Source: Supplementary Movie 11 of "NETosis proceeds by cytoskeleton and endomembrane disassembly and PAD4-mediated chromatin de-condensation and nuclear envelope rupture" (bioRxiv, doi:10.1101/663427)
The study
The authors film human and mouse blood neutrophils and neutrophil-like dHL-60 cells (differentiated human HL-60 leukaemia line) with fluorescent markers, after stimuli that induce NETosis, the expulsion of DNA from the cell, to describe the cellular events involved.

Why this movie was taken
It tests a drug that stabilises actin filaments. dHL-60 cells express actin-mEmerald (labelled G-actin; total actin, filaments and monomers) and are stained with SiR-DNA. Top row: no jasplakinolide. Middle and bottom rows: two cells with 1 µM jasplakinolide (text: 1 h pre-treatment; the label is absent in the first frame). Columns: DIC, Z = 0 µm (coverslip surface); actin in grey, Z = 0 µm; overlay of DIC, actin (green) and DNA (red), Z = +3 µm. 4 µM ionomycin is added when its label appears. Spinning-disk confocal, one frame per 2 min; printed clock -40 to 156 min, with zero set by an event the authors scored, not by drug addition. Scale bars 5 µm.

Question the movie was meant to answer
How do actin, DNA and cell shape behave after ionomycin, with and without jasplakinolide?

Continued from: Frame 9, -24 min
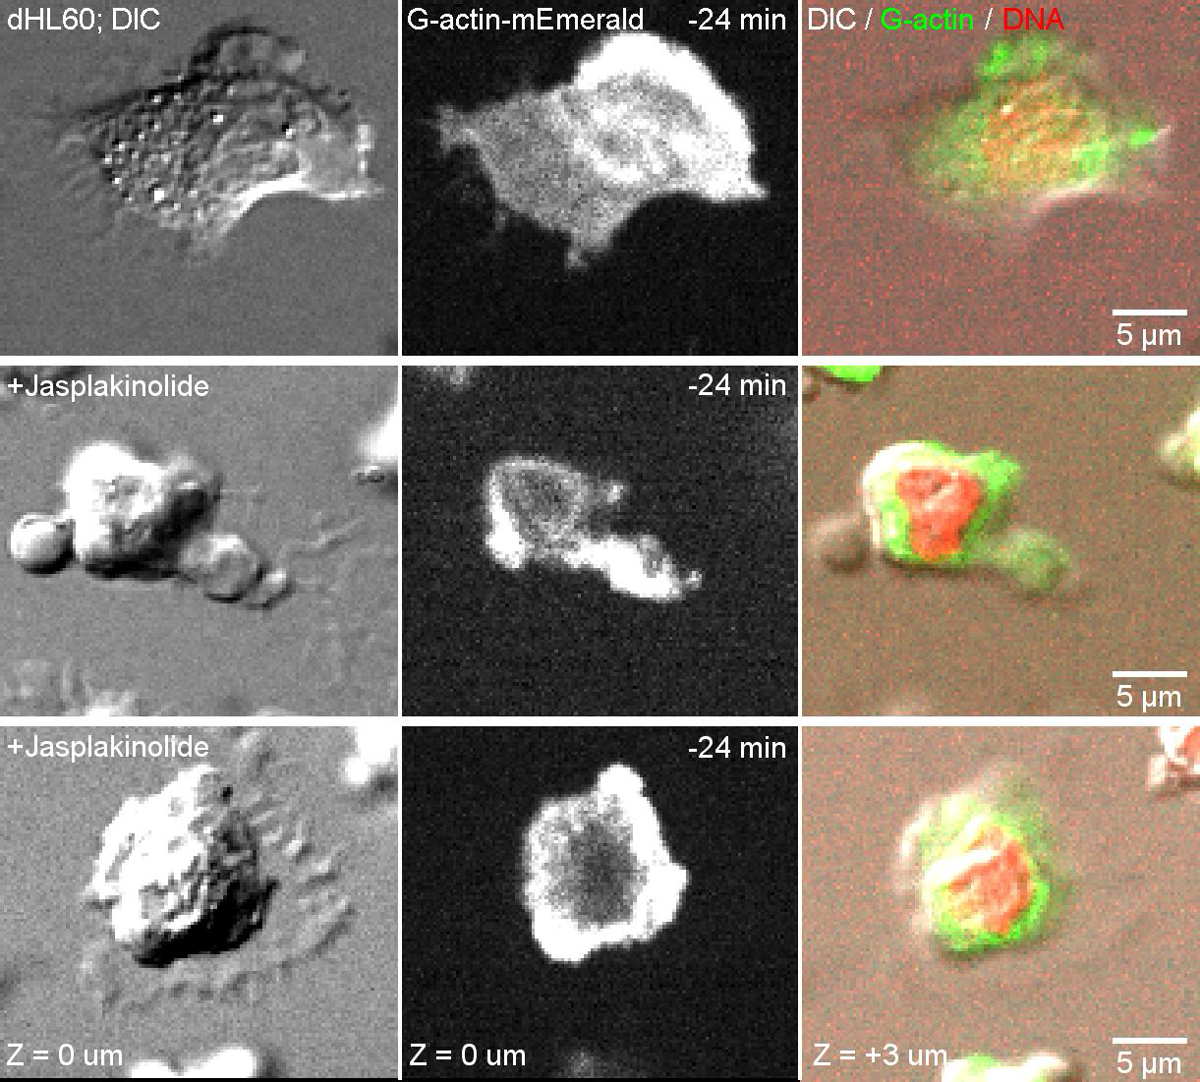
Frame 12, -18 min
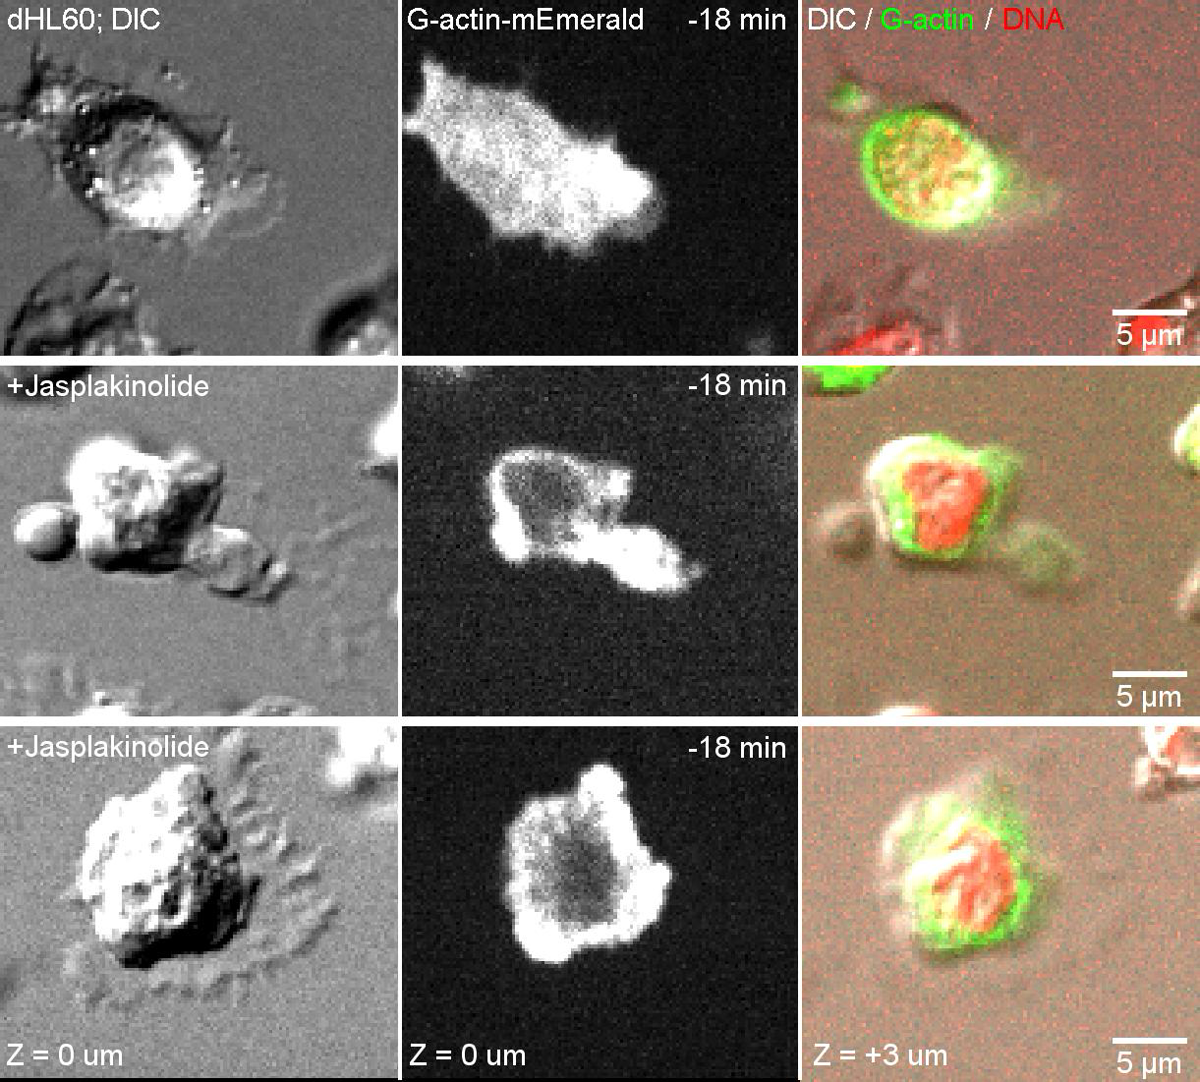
The untreated cell gives up its flat, crawling form and draws up into a taller, compact body. At -22 min it still pushes its actin-mEmerald-rich front forward. By -20 min the nucleus-containing half has domed up inside a thick actin band, leaving a thin, dim rear on the glass. By -18 min the front band is gone: basal actin is more even, brightest at one end, with ragged edges, and 3 µm higher a continuous cortical rim encloses an oval body. Myosin probably tensed the cortex as front assembly stopped, with filaments dismantled and reassembled into an even shell. This may be an ordinary pause between bouts of crawling or an early commitment to rounding, but ionomycin is still unlabelled. Its DNA signal stays inside that rim.

The middle treated cell slowly thickens its actin rim and a small knob on its flank, so stabilised filaments may still accumulate there or settle toward the glass. The bottom cell keeps its rim and fringe, and DNA remains compact in both.

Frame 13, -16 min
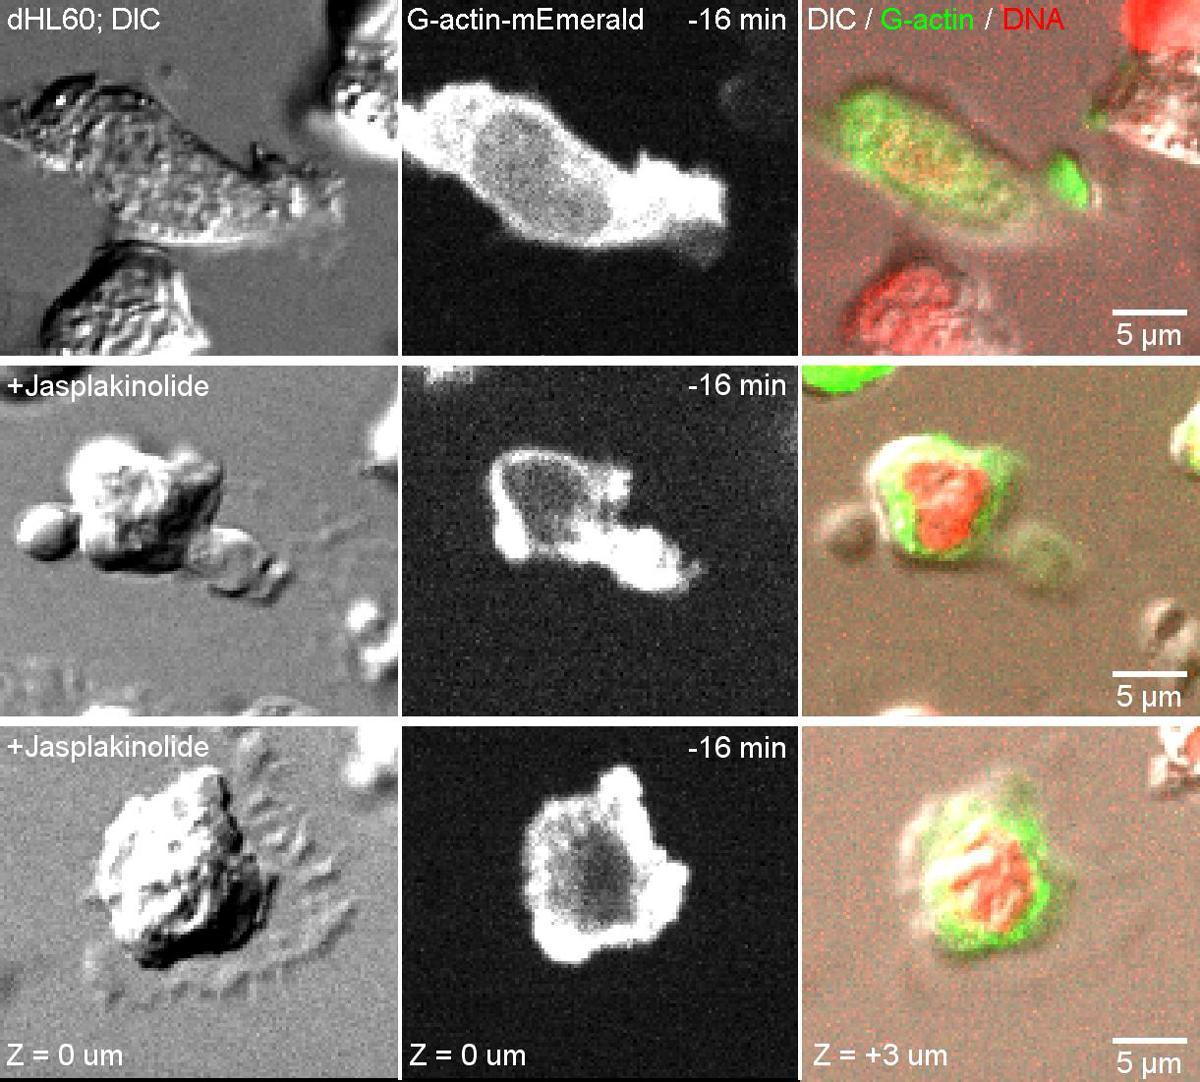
The untreated cell reverses its rounding within two minutes, so the compact shape I raised as possible early commitment now looks like a pause in crawling. It stretches into a long, low body with smooth flanks. Actin-mEmerald concentrates at both ends, and one end raises a ruffle bright even 3 µm above the glass. Filaments have probably been redistributed from the even shell into these two poles, though which leads is unclear.

Between them, a sharply bounded, bilobed region of weaker actin signal appears near the glass. It is probably the nucleus, pressed down as the body flattens and displacing actin-rich cytoplasm, rather than a local loss of filaments. The fainter DNA and missing cortical rim at +3 µm fit a plane grazing the cell's top, although a small focus change could contribute.

Both treated cells keep their actin rims; the bottom cell and its membrane fringe shift together, so that is not crawling. DNA remains confined, with ionomycin still unlabelled.

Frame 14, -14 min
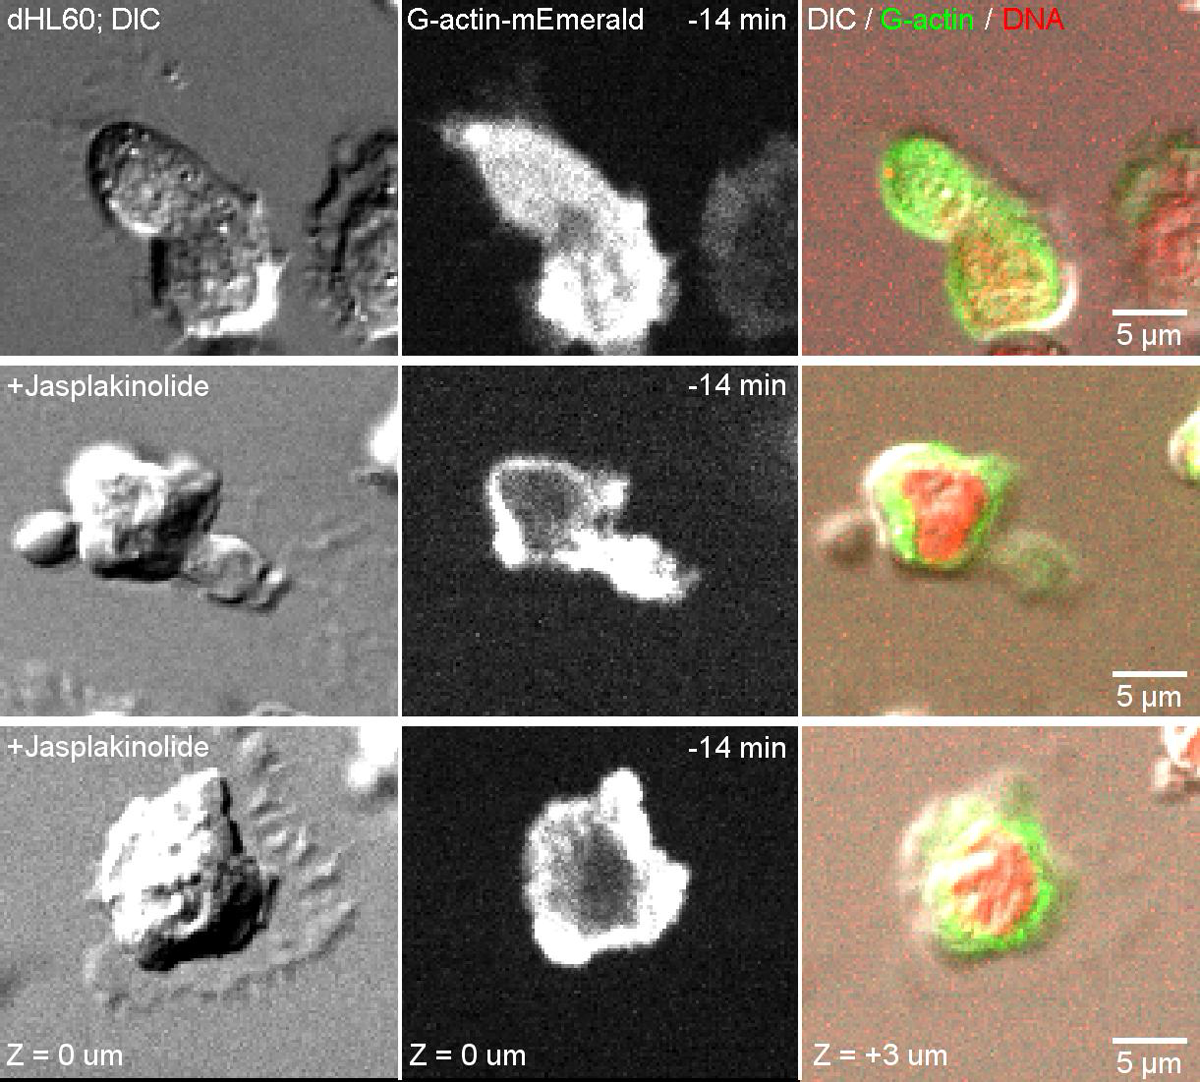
The untreated cell settles which of its two actin-rich ends leads, bending its long body into a front lobe and a rear lobe joined by a waist. Actin-mEmerald now fills the broad front lobe, which has ragged edges and raises a thick ruffle, while the other end tapers to a bright tip trailing faint fibres, probably a contracting uropod-like tail. The ruffle on the former right-angled end has gone, so filaments were probably dismantled there and reassembled at the new front. Neighbours shift too, so net travel is hard to judge.

The bilobed actin-poor region near the glass shrinks to a small patch at the waist, supporting the idea that it was a nucleus pressed down rather than local filament loss. Its faint DNA signal now appears mainly in the front lobe 3 µm up, so the nucleus has probably lifted and moved forward.

The treated cells hold their rims and compact DNA, unable or unprompted to repolarise. Ionomycin remains unlabelled.

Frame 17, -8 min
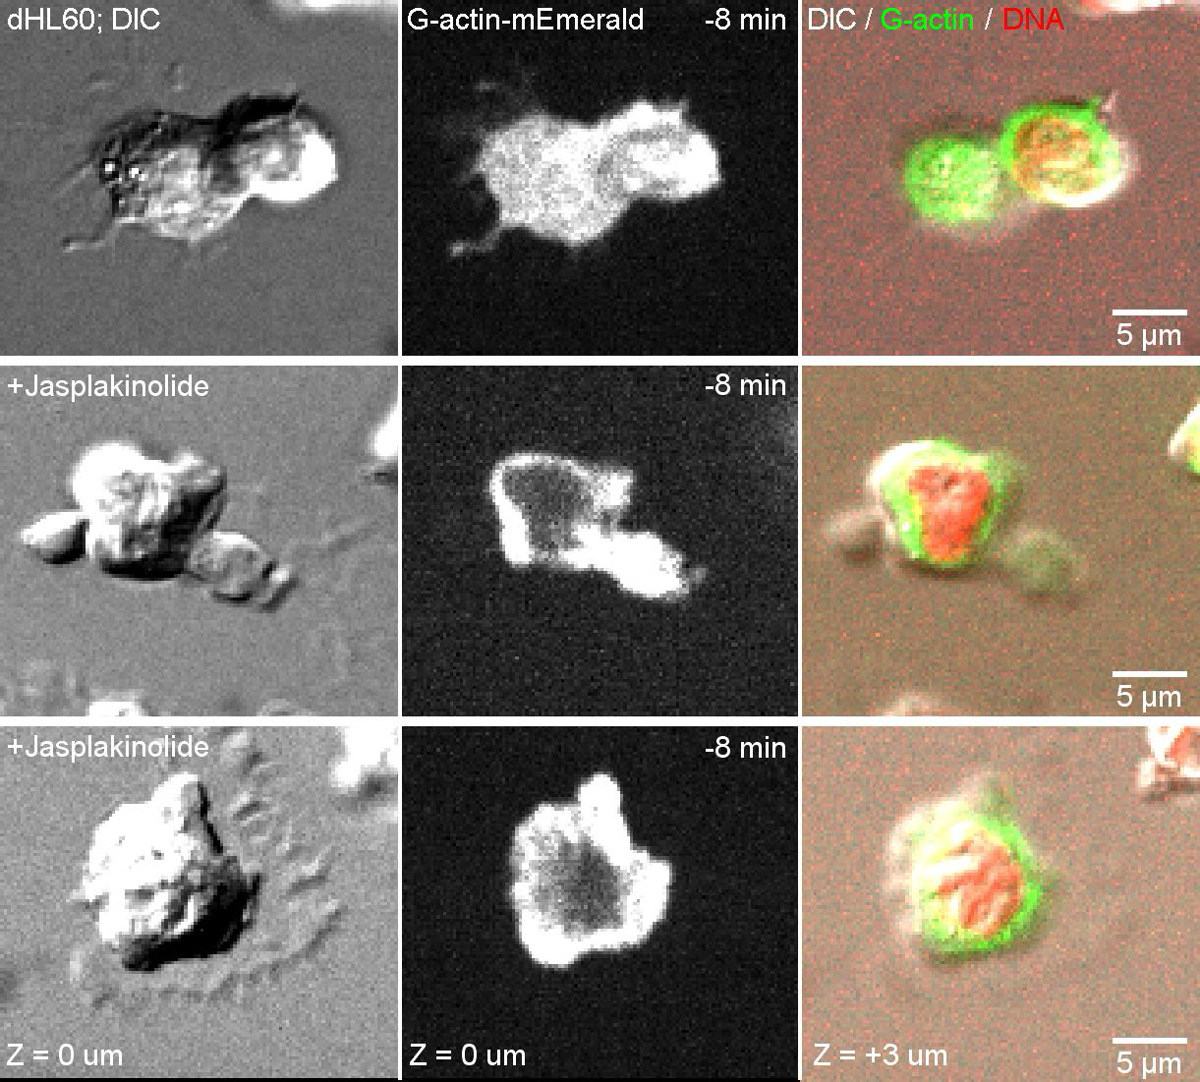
The untreated cell has not settled on a leading end, contrary to my last note; it changes which end leads, then draws up around its nucleus. At -12 min its former front has narrowed to a bright, actin-rich tip and the nuclear DNA lies in the opposite, broader half. By -10 min DNA is back beside a broad actin-mEmerald-rich ruffle, so the nucleus shifts within the body as polarity changes. By -8 min that ruffle is gone: DNA sits in a domed lobe enclosed by a cortical actin rim 3 µm up, joined to an evenly labelled, granular lobe trailing retraction fibres. Myosin is probably contracting the cortex while front filaments are dismantled. This resembles the reversible doming at -20 min, so it need not be commitment to NETosis.

A neighbour, seen at -12 and -10 min, is a smooth sphere with intense DNA signal, possibly already dying.

The treated cells hold their actin rims and confined DNA. Ionomycin remains unlabelled.

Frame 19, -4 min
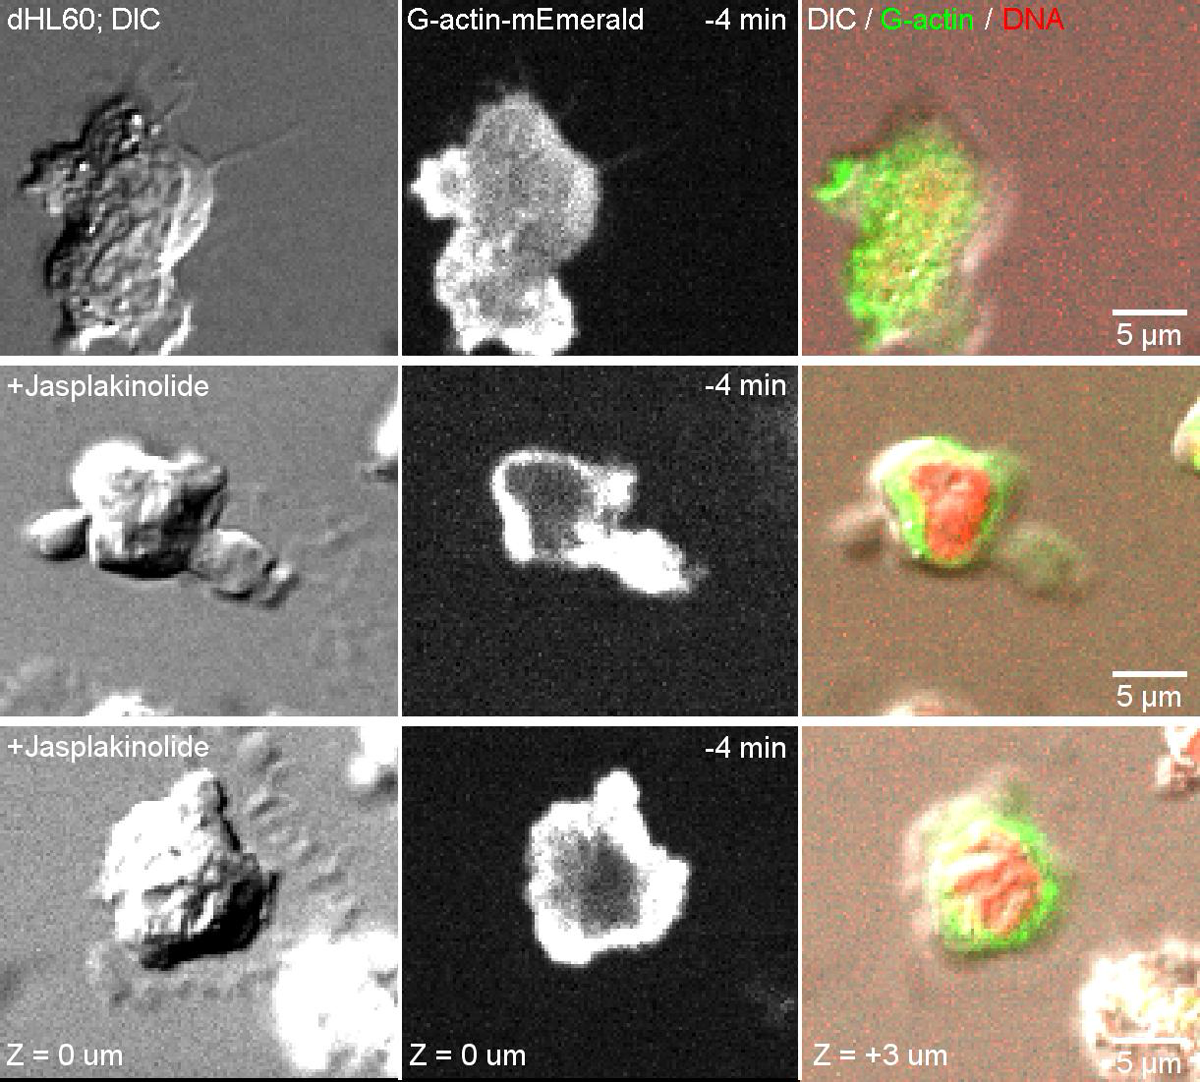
The untreated cell reverses its doming again, so the contraction at -8 min was another pause in crawling, not commitment to NETosis. By -6 min it has flattened into one broad sheet, with actin-mEmerald banked along a front around the nuclear end and granules at the dimmer rear. By -4 min that front has largely been given up. Thin fibres now trail from the side it occupied, probably retraction fibres left as membrane pulled away. Actin concentrates instead in a knob on the opposite flank and in lobes at one end, so several protrusions probably compete for recycled monomers and Arp2/3-driven branching before one wins.

The cell's DNA signal becomes faint and patchy at +3 µm, but none appears outside it. The nucleus has probably flattened below this plane with the body; this view cannot exclude early chromatin loosening.

Both treated cells keep thick actin rims, dim interiors and compact DNA. The bottom cell moves together with its fringe, so this is not crawling. A rough, rounded neighbour arrives beside it, probably by drifting. Ionomycin remains unlabelled.

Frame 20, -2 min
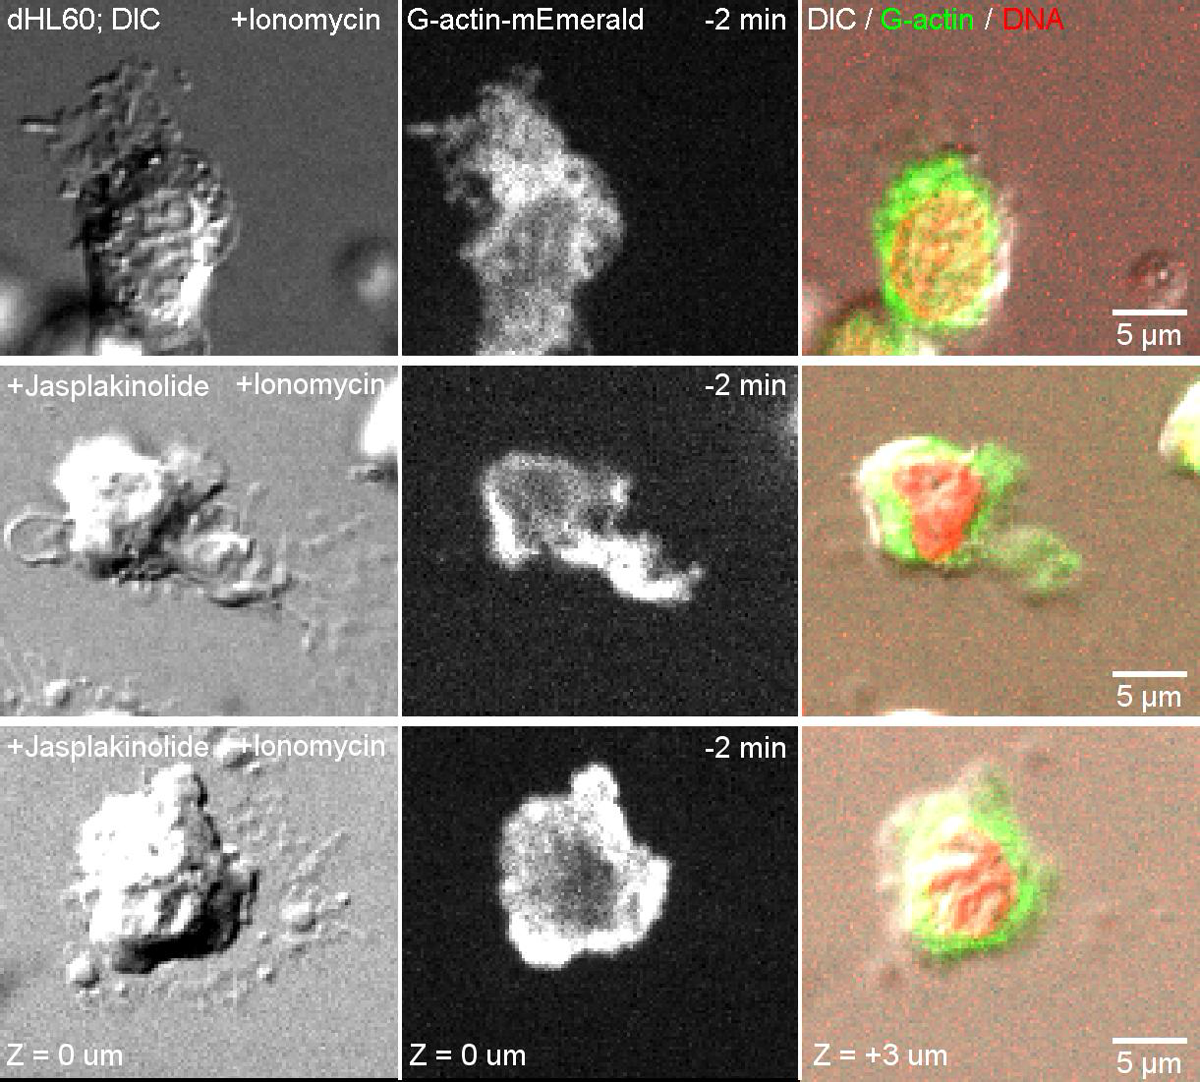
Ionomycin is now on, and all three cells respond within this frame. The untreated cell gives up its actin-rich fronts and pulls up around its nucleus, as a calcium surge activating myosin and filament-severing proteins such as gelsolin might cause. Its bright actin-mEmerald knob and end lobes are gone, leaving dimmer, mottled basal actin and a thin, frayed sheet. In other neutrophils, loss of edge-concentrated actin is how filament disassembly is scored, and it precedes the first shed microvesicles (PMC7502743), so filaments have probably begun to come apart here; some actin has also moved up with the body, since actin surrounds an oval nucleus at +3 µm. Similar doming reversed twice before the drug, so only its persistence would mark a response.

The treated cells keep their outlines and actin rims but probably shed plasma membrane. The bottom cell's smooth fringe breaks into beads, and spheres up to about 1 µm wide appear where none lay at -4 min; small bumps also roughen the middle cell's margin and process. These resemble microvesicles, so this membrane response does not need wholesale actin disassembly. A slight focus shift may also sharpen them and dim the middle cell's rim. A body beside that cell now looks like a clear, thin-walled vesicle. DNA stays confined in all three.

